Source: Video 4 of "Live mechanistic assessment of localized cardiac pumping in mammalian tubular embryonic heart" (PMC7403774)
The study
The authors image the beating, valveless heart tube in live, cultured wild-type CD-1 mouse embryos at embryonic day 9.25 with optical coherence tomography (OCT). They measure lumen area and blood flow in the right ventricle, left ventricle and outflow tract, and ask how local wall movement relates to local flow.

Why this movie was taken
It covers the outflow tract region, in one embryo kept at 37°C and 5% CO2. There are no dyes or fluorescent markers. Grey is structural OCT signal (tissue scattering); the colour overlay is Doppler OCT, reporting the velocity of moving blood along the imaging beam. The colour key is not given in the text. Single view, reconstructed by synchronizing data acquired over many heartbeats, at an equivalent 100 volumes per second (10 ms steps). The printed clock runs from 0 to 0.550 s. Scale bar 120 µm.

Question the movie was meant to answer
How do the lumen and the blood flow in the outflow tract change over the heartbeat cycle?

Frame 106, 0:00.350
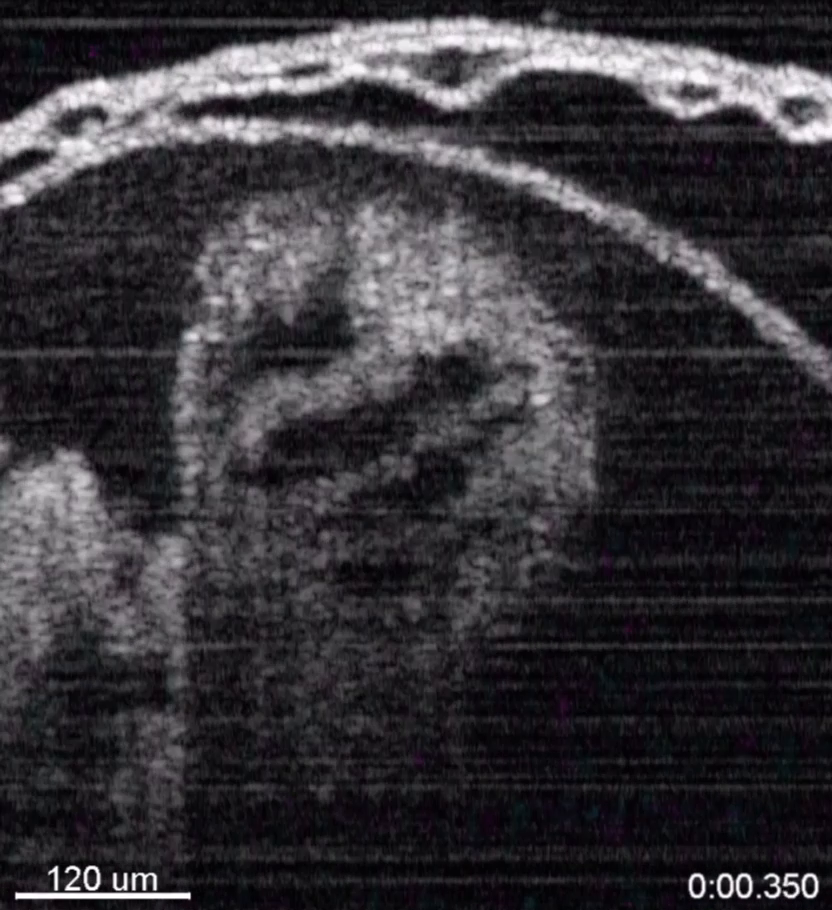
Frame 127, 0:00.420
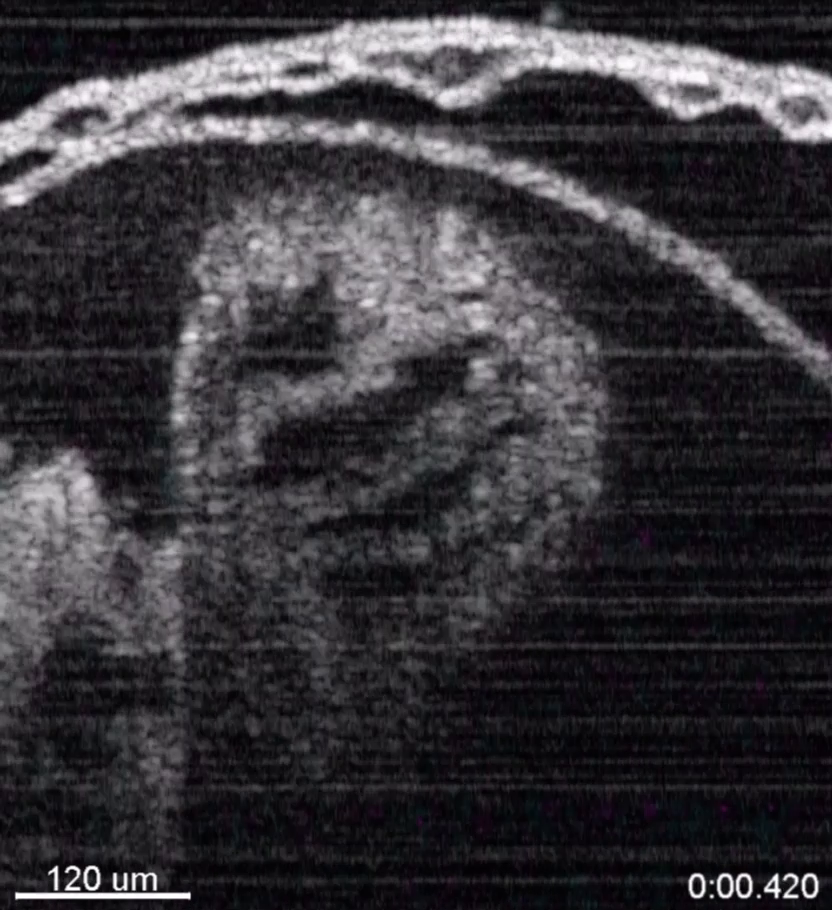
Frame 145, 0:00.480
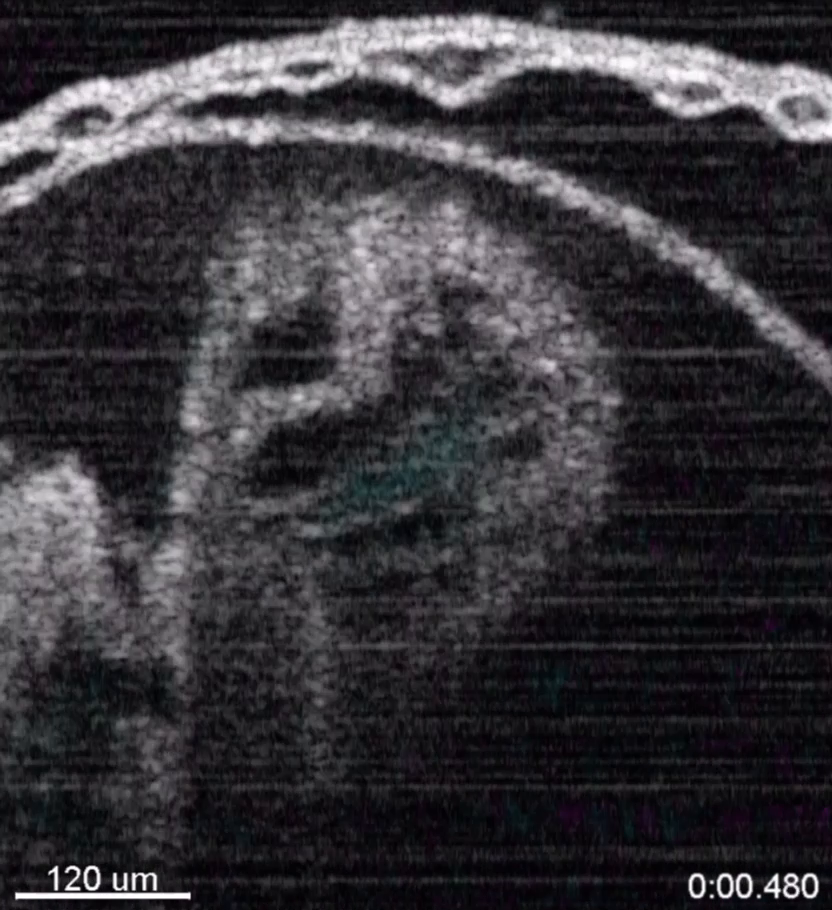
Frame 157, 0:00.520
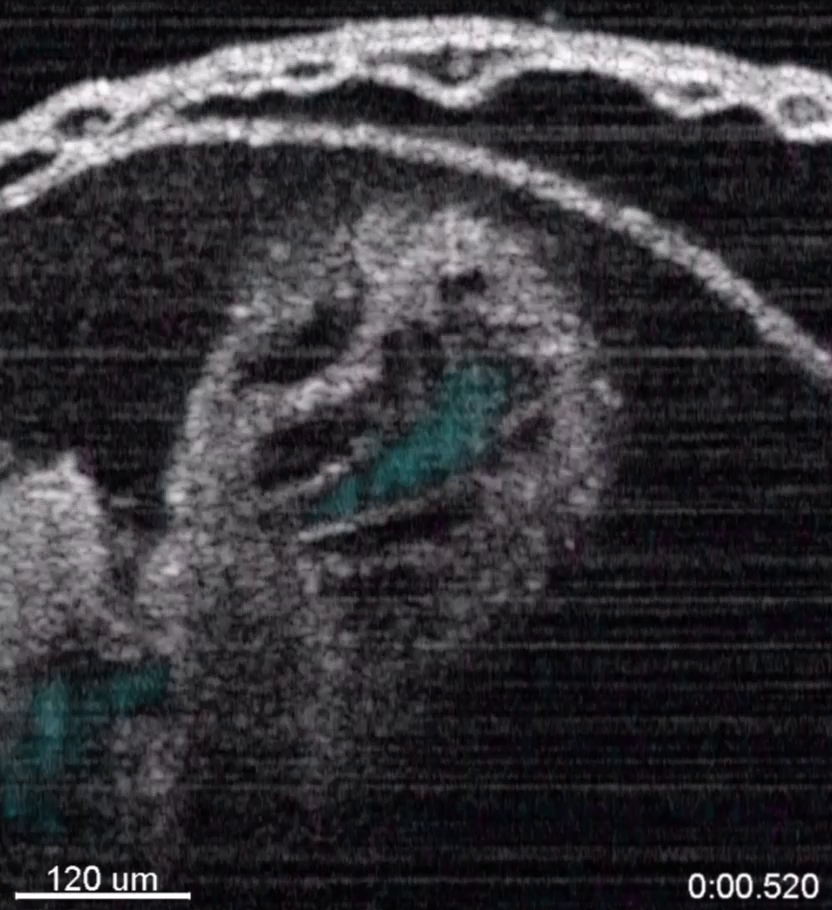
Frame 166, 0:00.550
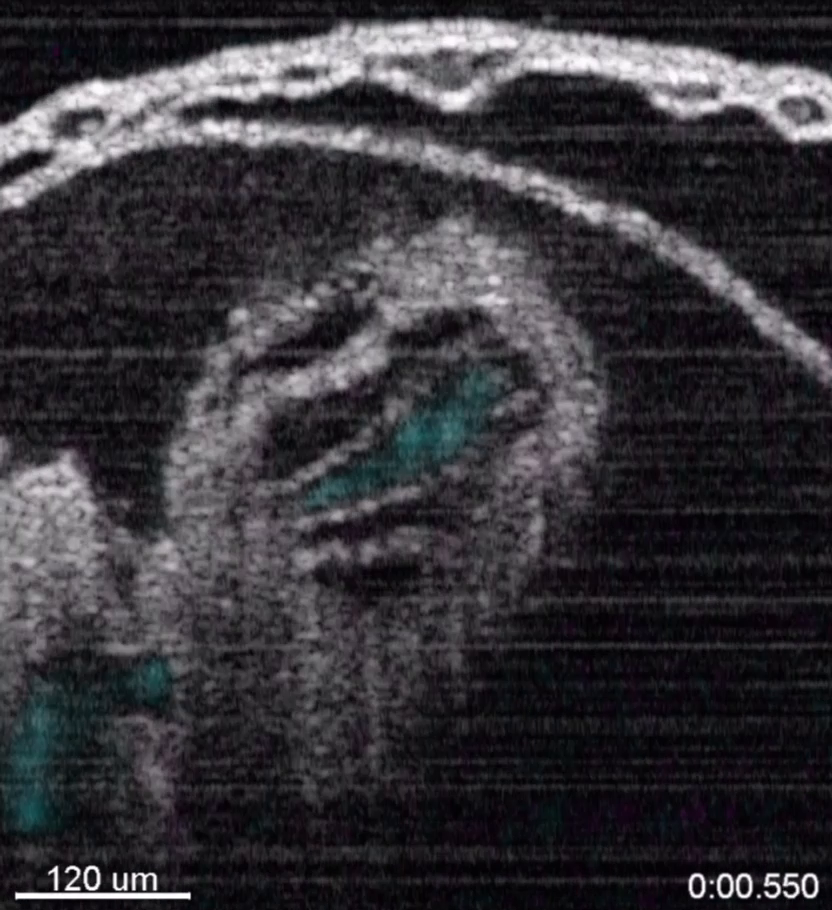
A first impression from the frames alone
Sinking tissue may carry the blood's Doppler sign, giving an internal key to flow direction. Seen: as flow returns (about 0.47–0.50 s), the near upper shoulder and side wall seem faintly tinted with the same Doppler sign as the blood, at the time this tissue drops deeper. By the notes' measurement (about 55 µm in 40 ms), it moves at roughly 1.4 mm/s. Inference: if the tint is real tissue Doppler, this sign means movement deeper into the image. Blood in the oblique lumen would then run from its upper far end to its lower near end, and blood in the deeper channel would also run deeper. The notes left direction unresolved because no velocity key was given. A direction toward the deeper side would fit ejection toward the arch arteries. The tint is weak and could come from compression or display blending.

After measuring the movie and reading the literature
Wall tint shows flow direction already printed
The faint tint on the moving heart wall is real and mostly follows whether the wall moves up or down, so it correctly shows that blood runs downward through the outflow tract, but the paper's own figure already prints that colour key and direction.

An embryonic heart wall moves along the imaging beam as its blood does, so Doppler that is not restricted to blood should colour both. The first reader suspected this and used the sinking shoulder as a key to flow direction. Raw phase and the 3D volume, which would settle it, are not available, so the test here rests on display colour.

When flow returns, the upper-left shoulder becomes about two grey levels more cyan just as its speckle moves deeper; 44 of 44 sinking shoulder patches agree. In the same window the roof and upper-right wall turn magenta as they rise, 76 of 81 patches, beside cyan blood. The reader missed this opposite colour, and spilled blood colour cannot make it. Altogether 223 of 238 moving patches in the window agree in sign, and 687 of 850 over the cycle.

Tint follows axial motion with rho 0.45, best at zero time shift. It stays 0.43-0.46 away from strongly cyan pixels. With lateral motion and brightness held fixed, the axial correlation is 0.44, while the lateral one is zero. It repeats in 2 of 2 testable movies: Video 2 (0.54) and Video 3 (0.36). Video 1 is en face and cannot test it.

Some results are weak or contrary. 163 of 850 moving patches have the wrong sign. Video 3 drops to 0.27 once resting colour is removed. The near side wall agrees in the window but only weakly over the cycle (0.21). In the shoulder alone, axial and sideways motion fit equally well. The reader's wall speed is not confirmed: an edge falls at about 2 mm/s, but regional axial optical flow peaks near 0.2 mm/s, probably because the edge also moves sideways or out of plane.

The inferred direction is nevertheless right, and was never unknown. Fig. 9, made from this movie, prints cyan = Down and magenta = Up and labels the stream forward flow from L1 at upper right to L3 at lower left. Fig. 11 plots the same direction, and the text attributes it to right-ventricular ejection. The identity of the deeper channel remains untested.

Only the wall tint goes unmentioned. The Methods compute velocity at each pixel and describe no tissue mask, so it is expected. The nearest other paper opened, a review, describes Doppler OCT as measuring sample movement and cites heart-wall velocimetry; dedicated papers could not be opened. This is a consistency check of a published key, with little new biology.

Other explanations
1. Compression or white balance (4%): a pink offset and chroma blocks exist, but would not invert with wall direction or peak at zero shift.
2. Blood colour spilling into wall (3% as full cause): rho stays 0.46, 0.45 and 0.43 for patches more than 10, 20 and 40 px from strongly cyan pixels, and spill cannot give magenta beside cyan blood; it may add colour near the lumen.
3. Brightness or display blending (<1% as full cause): axial term survives holding brightness fixed.
4. Sideways motion (<1%): in the shoulder alone axial and lateral cannot be separated (0.65, 0.64), but over the whole heart the lateral partial correlation is 0.00.
5. Reversed key or phase wrapping (<1%): contradicted by the printed key; the paper's formula gives a limit near 10 mm/s, above the tabulated 5.9 mm/s outflow peak.

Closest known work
Nearest opened: PMC7403774 (source): same movie with key and forward flow printed; it does not discuss wall tint.
PMC7712379 (opened, passages): review saying Doppler OCT measures sample movement along the beam, OCT measured strain in chick heart, and citing Doppler wall velocimetry in Drosophila; same principle, other species.
PMC5920204 (opened, passages): Doppler regression for blood in quail embryos; cites tissue Doppler OCT strain in chick.
Not openable: PMC3296455, PMC2994925, PMC5152918; known only by titles cited in a check.
Left as new: only that these overlays also carry wall velocity, a use of a known effect.

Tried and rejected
Green minus mean(red, blue) replaced by green minus red, which separates cyan from magenta better. Surface-edge tracking not used as axial speed: clipped at the window top and mixes oblique, sideways movement. Second half of the file is the same reconstructed cycle looped, so it only checks compression. Video 1: wrong orientation. A check failed on a syntax error and gave no result; rerun as a check.

